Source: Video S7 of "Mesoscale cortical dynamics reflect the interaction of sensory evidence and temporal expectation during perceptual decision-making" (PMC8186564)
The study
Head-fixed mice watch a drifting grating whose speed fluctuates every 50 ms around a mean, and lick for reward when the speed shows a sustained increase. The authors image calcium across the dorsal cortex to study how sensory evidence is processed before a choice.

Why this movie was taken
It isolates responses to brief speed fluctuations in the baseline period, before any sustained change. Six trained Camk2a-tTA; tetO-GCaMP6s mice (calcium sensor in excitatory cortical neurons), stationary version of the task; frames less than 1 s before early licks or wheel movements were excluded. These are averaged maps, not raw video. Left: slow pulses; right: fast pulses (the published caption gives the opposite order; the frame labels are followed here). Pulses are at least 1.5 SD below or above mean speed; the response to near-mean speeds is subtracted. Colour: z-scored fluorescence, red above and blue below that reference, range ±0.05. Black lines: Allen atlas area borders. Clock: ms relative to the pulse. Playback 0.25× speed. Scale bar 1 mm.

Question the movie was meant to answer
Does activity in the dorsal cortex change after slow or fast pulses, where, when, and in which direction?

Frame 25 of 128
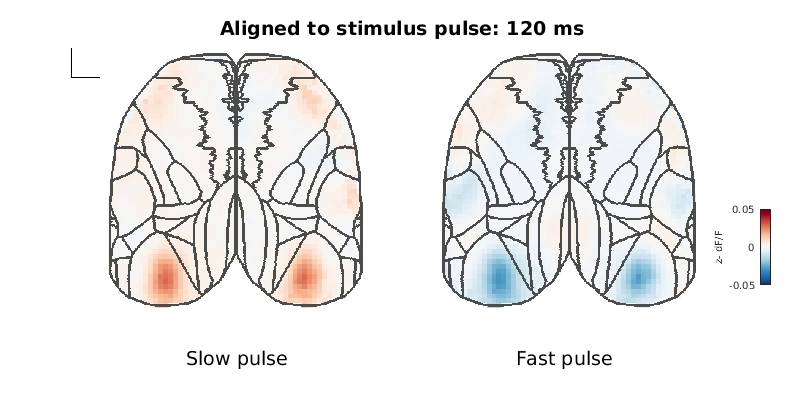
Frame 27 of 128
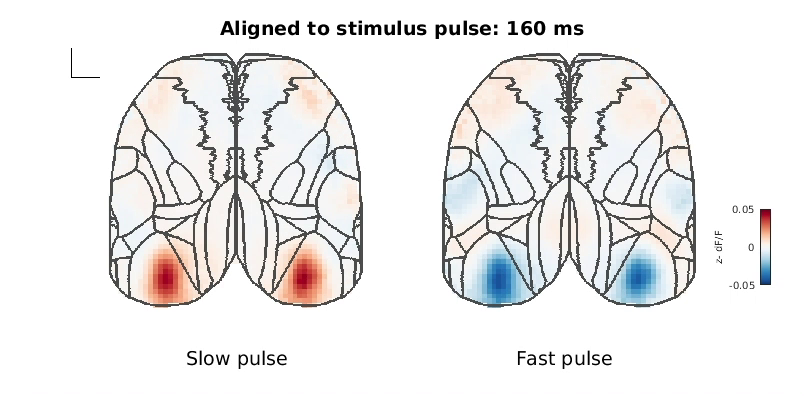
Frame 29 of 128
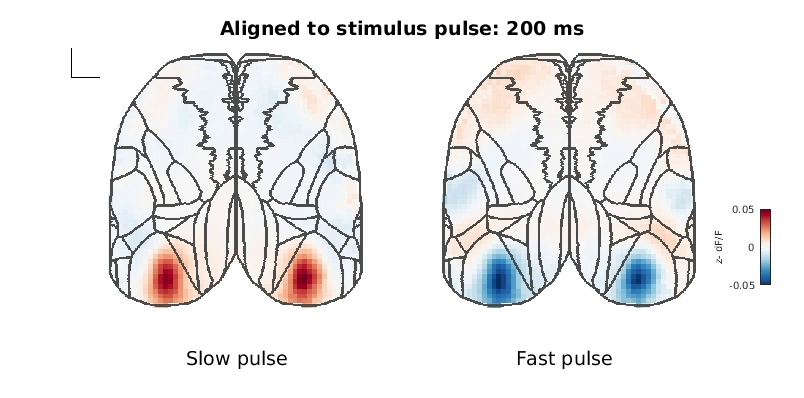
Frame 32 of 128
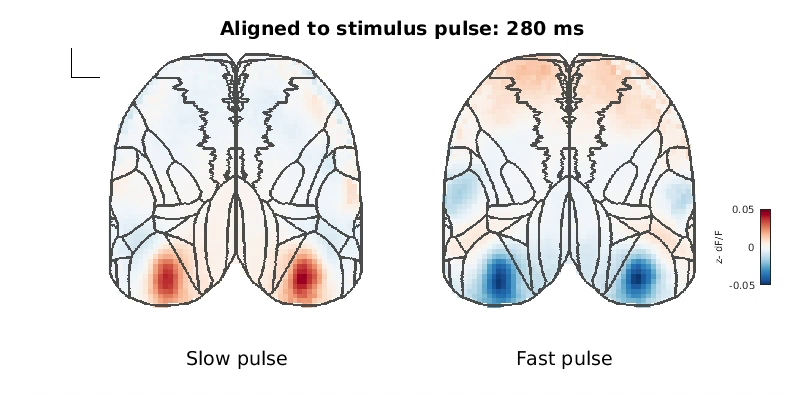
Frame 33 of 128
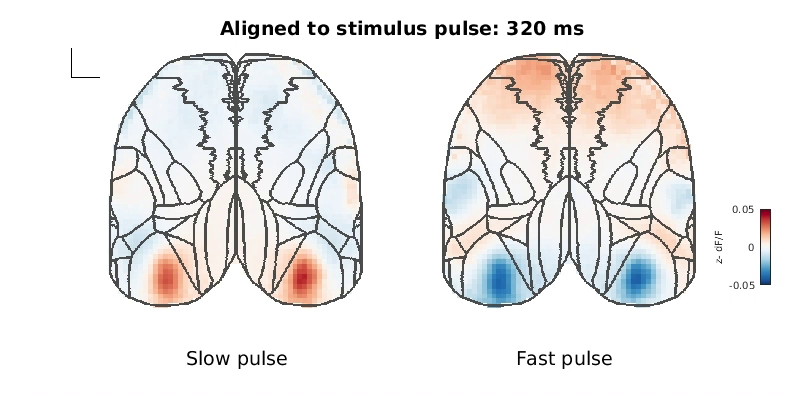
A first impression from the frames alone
V1 follows speed with inverted sign: less activity for faster motion, nearly mirror-symmetric about the mean. Frames: one fixed focus per V1 rises after pulses labelled slow and falls after those labelled fast. The two responses are similar in size; the slow one peaks near 200 ms and the fast one bottoms near 240 ms. Established knowledge: many mouse V1 cells prefer temporal frequencies above this task's mean, so a population decrease to fast motion is unexpected. Inference: the trained V1 population could encode speed deviations almost linearly with negative slope, through adaptation to the mean speed, fast-driven inhibition, or tuning at this grating's spatial frequency. A 50 ms slow pulse also leaves the grating more static, so V1 may follow dwell time at one phase rather than speed itself.

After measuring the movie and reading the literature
Mouse visual cortex dims for faster motion
In mice watching moving stripes, brief slow-downs raise activity and brief speed-ups lower it in the primary visual cortex; the effect is real, but the source paper already reports it and explains it by this area's known preference for slow motion.

Not tested first: the cause. Nothing here gives a V1 tuning curve around 1 Hz, varies spatial frequency, or separates adaptation or inhibition from tuning.

What is seen: when the grating briefly slows, a spot in each primary visual cortex brightens; when it briefly speeds up, the same spot dims. Slow reaches +0.044 to +0.046 at 200 ms and fast -0.045 to -0.047 over 200-280 ms, in 4 of 4 foci, against pre-pulse wobble of 0.001-0.002. With panels properly aligned, the two maps are near mirror images: V1 pixels correlate at -0.97 to -0.98 with slopes near -1, from 160 to 280 ms. My earlier figure of about -0.4 was an alignment error. The mirror is not exact: the fast trough is about one sample later or flatter, clips more, and later rebounds on the right.

This is an average of six mice. Individual traces show the regression trough and the fast dip in 6 of 6, by eye; after slow pulses one trace only climbs back to about zero.

The labels are right and the published video caption is reversed: five figures, the fast-only movie and the text agree.

Other movies: the negative V1 focus appears in the regression movie for trained and naive mice, and as a smaller fast dip in running sessions. Evidence against generality: the naive whole-area fast trace drifts upward on average, 2 of 3 mice up, and in running sessions the whole-area fast response is mostly positive. The clear two-way effect is therefore claimed only for stationary trained mice; naive support is the regression.

The first reader called the sign unexpected. The paper states it, plots it, shows the reverse in anterior visual areas, and explains it by V1 preference for slow motion. Independent single-cell work finds V1 most responsive to low temporal and low spatial frequencies, and this grating was coarse. My inference, about 75%, is that bulk V1 sits on a falling slope, so small steps give opposite, similar changes. Any smooth slope would look locally linear. Sustained increases give a modest V1 decrease not clearly ordered by size, which does not favour a linear code.

Movement does not explain it in stationary mice: the trough survives the movement model. Adaptation or inhibition may contribute. Training may change the size, not evidently the sign.

Conclusion: real, already reported and explained. Of the reader's inferences, tuning is supported; an unexpected, trained, linear code is not.

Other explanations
1. Swapped labels: under 3%. Figs 5F-G, 7B-C, S1F-G, S8B and S10, mmc9 and the text all agree with the frame labels; the video caption is reversed.
2. Adaptation to 1 Hz, or fast-driven inhibition: about 12%, possible contributor, untested; only excitatory cells are labelled.
3. Longer dwell at one phase: about 5%. A 50 ms sample at 1 Hz is 1/20 cycle and pulse-to-mean difference is of order 0.01 cycle (arithmetic). Not separately tested.
4. Created by training: about 5% for the sign, since a negative focus is present in naive maps. Size may depend on training: the trained whole-area trough is about -0.04 against -0.01 naive (Figs S8A, by eye), but n = 3 naive mice.
5. Movement, arousal or blood: under 5% in stationary mice. Against it: Fig S9B and E keep the VISp trough after movement is modelled, and 405 nm correction. For it: a brief face-motion dip follows fast pulses (Fig 5H). In running mice the whole-VISp fast response is mostly positive (Fig S10A), so movement can mask the dip.
6. Reference subtraction making the mirror: unlikely by reasoning, since subtracting the same map from both pushes them the same way, not opposite.

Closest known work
Nearest: PMC8186564 (opened, source): same data, same result, same explanation; nothing left as new except the measured near-unity spatial mirror, which restates Fig 5F.
PMC9170684 (opened in part): same V1 preference for low temporal frequency at low spatial frequency; differs in single cells, noise stimuli, 4 s epochs.
PMC7477338 (opened in part): V1 more responsive at low temporal frequency than dLGN; anaesthetised, electrodes.
PMC11499283 (opened in part): same task with electrodes; VISp units respond early and briefly to fast pulses, also in untrained mice; passages read do not give the V1 population sign.
Andermann 2011, Marshel 2011: not opened, cited through the source.

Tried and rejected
My own claim that the mirror holds only at the V1 focus (correlation about -0.4) was an alignment error and is rejected: after alignment it is -0.95 to -0.96 over the posterior map at the peak. Label swap: rejected. Clipping as sole cause of equal size: rejected, Fig 5G area means are about +0.017 and -0.019 by eye. Scale-bar reading failed, so no widths in mm. First reader's premise that the sign is unexpected: not supported by a check.

